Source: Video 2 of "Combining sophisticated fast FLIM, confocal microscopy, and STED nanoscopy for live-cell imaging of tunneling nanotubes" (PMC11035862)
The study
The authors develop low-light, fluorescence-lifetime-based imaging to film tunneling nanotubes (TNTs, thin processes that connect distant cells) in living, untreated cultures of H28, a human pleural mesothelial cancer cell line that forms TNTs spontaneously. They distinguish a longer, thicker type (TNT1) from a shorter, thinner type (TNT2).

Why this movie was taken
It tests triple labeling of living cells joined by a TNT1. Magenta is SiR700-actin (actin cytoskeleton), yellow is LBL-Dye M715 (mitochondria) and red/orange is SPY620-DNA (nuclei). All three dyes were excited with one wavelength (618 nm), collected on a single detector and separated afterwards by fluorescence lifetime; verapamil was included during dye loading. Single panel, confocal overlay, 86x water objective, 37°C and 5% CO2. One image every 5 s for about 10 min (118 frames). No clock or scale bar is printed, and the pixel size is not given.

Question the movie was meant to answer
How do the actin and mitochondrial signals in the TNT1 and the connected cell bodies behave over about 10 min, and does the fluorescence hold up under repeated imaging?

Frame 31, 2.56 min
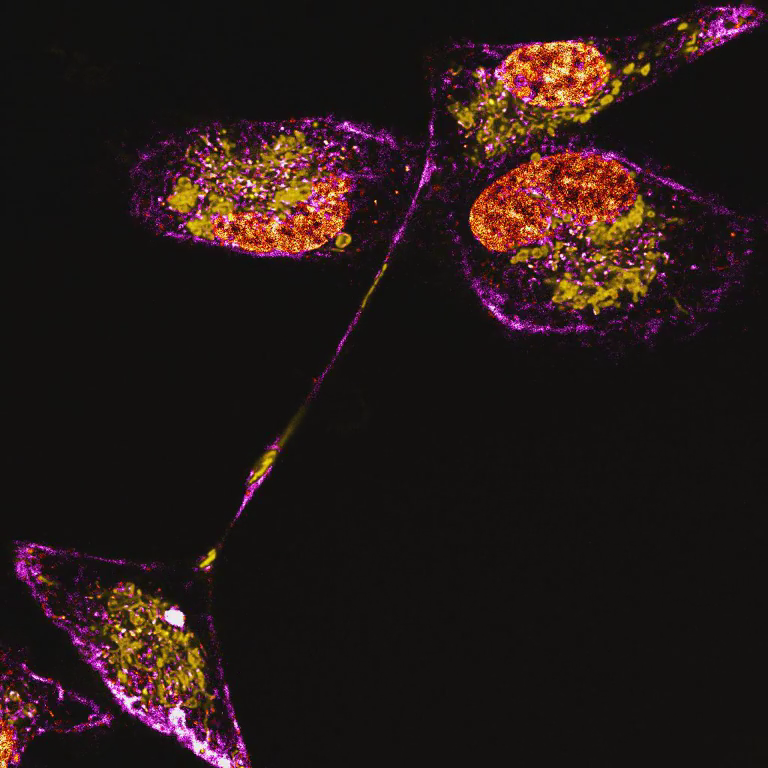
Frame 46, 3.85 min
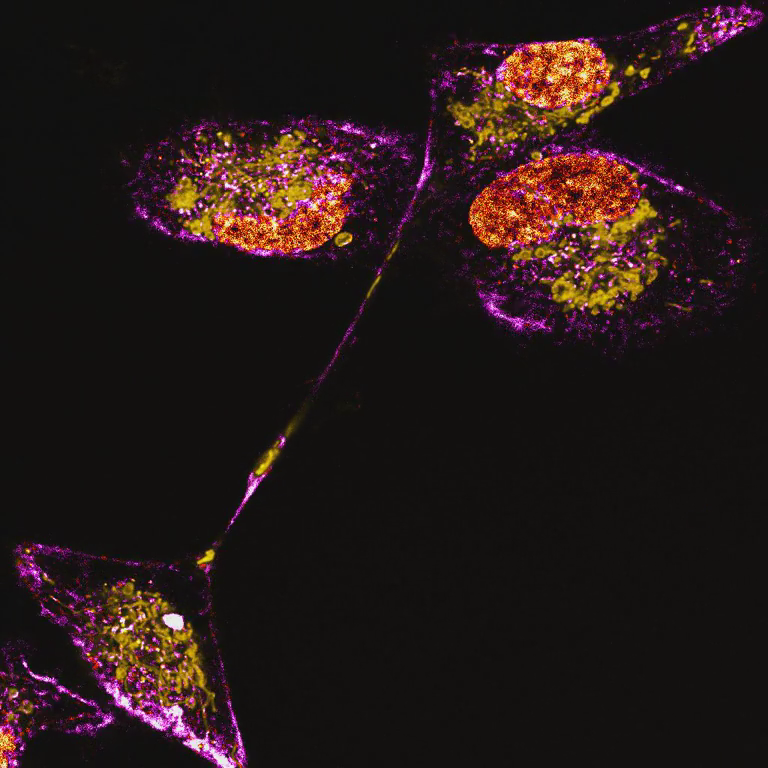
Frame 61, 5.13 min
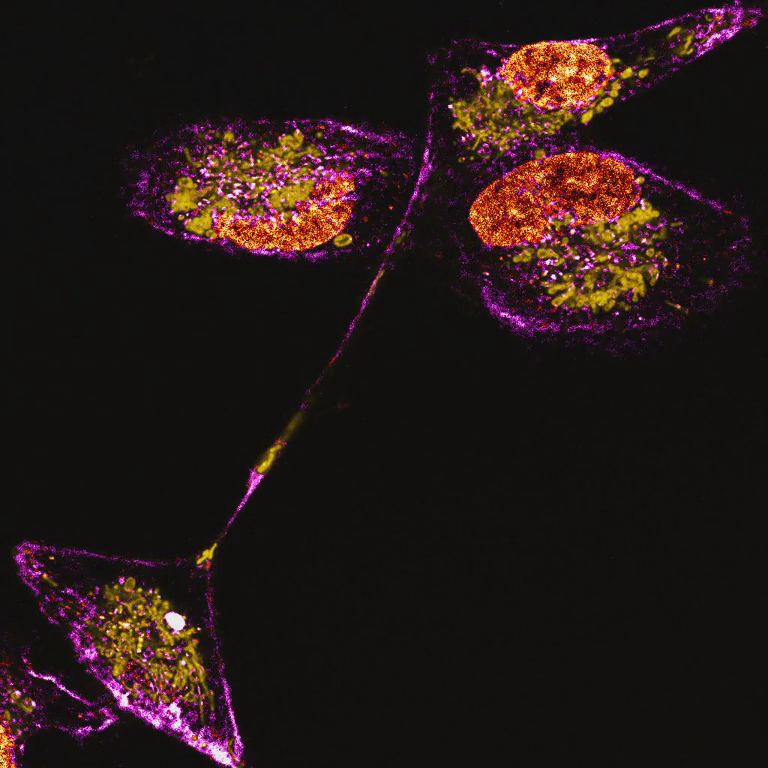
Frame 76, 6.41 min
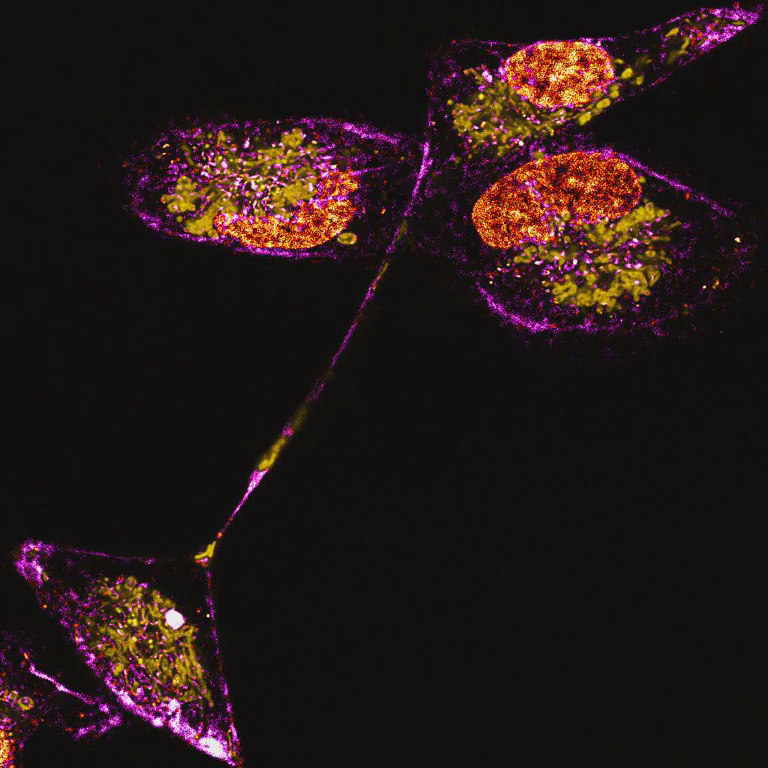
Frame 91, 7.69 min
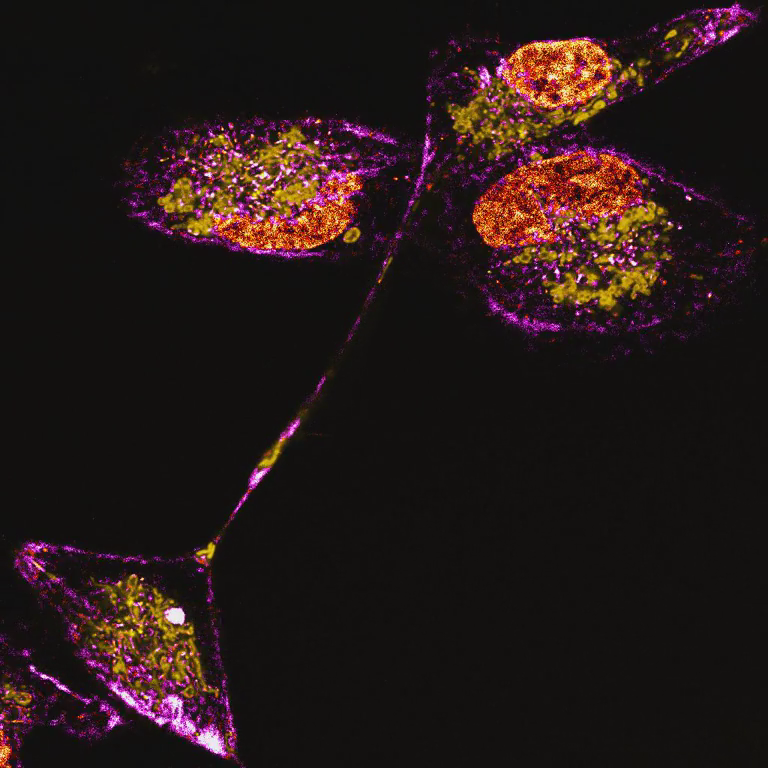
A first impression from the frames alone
An actin-rich wedge forms directly behind a slowly advancing mitochondrion and stays with it. Seen: from about 1.9 min SiR700-actin fills the rear of the swelling just as a small mitochondrial fragment there is lost as a separate piece. The wedge then persists, becomes very bright by about 7 min, and stays at the trailing side while the mitochondrion edges toward the cell group. Known: actin can push, cage or anchor mitochondria in cell bodies. Inference: one-sided actin could push the organelle, block its backward slip, or brace the membrane where the tube narrows. Passive filling of vacated space, focus change or lifetime misassignment could look the same. The persistence for about 8 min and the fixed polarity make it worth testing.

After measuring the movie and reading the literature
Actin wedge behind a mitochondrion in a nanotube
In one swelling of one tunneling nanotube, two existing patches of actin dye joined into a bright lasting wedge behind a mitochondrion when a small fragment between them rejoined it; whether the actin pushes, braces or only fills space cannot be told from this movie.

This is one swelling in one tunneling nanotube, and the tests that would settle cause are missing: no membrane or cytosol marker, raw lifetimes, z-stack or inhibitor. What follows separates what is seen from what is not.

Seen: SiR700-actin behind the mitochondrion rises from about 27k to 44k display units by frames 41-50 and stays high to the end, with a step at frame 24 (interval 22-33). Whole-field actin changes by 2%. It levels off at about 4 min, not 7.

Seen: the wedge is not new from nothing. In frame 1 an actin tail and cap are already present, split by a small mitochondrial fragment. At frames 22-23 the fragment appears to rejoin the main mitochondrion, its signal moves to the next window, and actin occupies the gap. Filling of vacated space thus explains the place and moment. It does not explain most of the increase: across the swelling actin gains 29% by frames 47-60, from 25% in density and 10% in area. Assembly, compaction, contraction or focus must add something.

Does the actin act on the mitochondrion? Evidence is mixed. For: the wedge keeps to the rear; the swelling's shoulder starts moving at about frame 26, when the wedge forms; the mitochondrial centroid moves only later; the rear edge gains slightly on the shoulder. Against: the mitochondrial front was already advancing before the wedge and did not speed up at it; the centroid falls behind the shoulder; about 8 of 13-14 px of travel by frame 111 is matched by movement of the triangular cell; actin also gathers in front late on. I therefore cannot confirm or exclude pushing or bracing, and rate pushing as least likely.

Repeats: 0 of 2 informative movies. In Video 1 the only comparable mitochondrion moves away from its actin blob, and the Video 3 tube has no wedge. Another mitochondrial signal in the same tube is inconclusive.

Late frames are blurred, and two dyes with close lifetimes share a detector.

Fig 4 A7-A9 shows the wedge but labels only bulging, reorientation and migration. The nearest opened paper, PMC11076292, describes propelling actin tails on mitochondria in cell bodies. What remains new is a single, unexplained actin wedge in a nanotube swelling.

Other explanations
1. Local actin assembly or contraction at the rear that narrows or braces the tube (25%). For: density gain; rear flank narrows from 11.6 to 7.1 px at s=80; shoulder starts moving with the wedge (f26 versus f24). Against: narrowing is also expected if the swelling simply moves on; no myosin or membrane data.
2. Imaging effect: z-tilt, focus or lifetime assignment (15%). For: one detector, close lifetimes 1.644 and 1.26 ns, colours nearly exclusive early, late blur, flickering mid-tube actin. Against: onset comes while mitochondrial sharpness is stable and the wedge is ordered.
3. Push or backstop on the mitochondrion (10%). For: fixed rear side for 8 min; mitochondrial centroid advances only after the wedge forms; the rear edge gains slightly on the shoulder. Against: the mitochondrial front already moves before the wedge, with no speed-up at it; by f111 roughly 60% of the shared travel is matched by movement of the triangular cell (8.1 of 13-14 px); centroid falls behind the shoulder; 1 of 1 V1 pair separates. The earlier centroid comparison is weakened by fragment rejoining. One other moving mitochondrial signal in this tube gives no clear answer: detrended rear actin exceeds front in 58% of frames.

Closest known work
Nearest opened: PMC11076292 (passages). Same: actin on one side of a mitochondrion. Differs: cell bodies, actin wave, comet tails that displace mitochondria in metaphase or after nocodazole; in untreated interphase cells they are not propelled. Left as new: only a one-sided actin wedge in a TNT swelling, 1 case, mechanism untested.
PMC4805541 (opened, passages): actin waves widen neurites and raise transport; no wedge behind a mitochondrion in the passages read.
PMC10598779 (opened, passages): live F-actin and mitochondria in glioblastoma TNTs; no one-sided actin in the passages read.
Abstracts only: PMC7105375, PMC5660205 (actomyosin and axon diameter), PMC6334941 (solid bodies in membrane tubes), PMC3302868 (mesothelioma TNTs).

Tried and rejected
Rejected: bleaching or global gain; whole-tube flicker (r = -0.05); saturation; spliced or repeated frames.
Withdrawn from my first report: that refilled space explains most of the gain (density does more than area); that the mitochondrion barely moves relative to the swelling (edges differ by about 0.5 px/min); that no timing favours a push (the centroid does); and that faster mitochondria in the tube lack a rear excess (one signal tracked; after removing the static gradient, rear exceeds front in 58% of frames and clearly in f41-80).

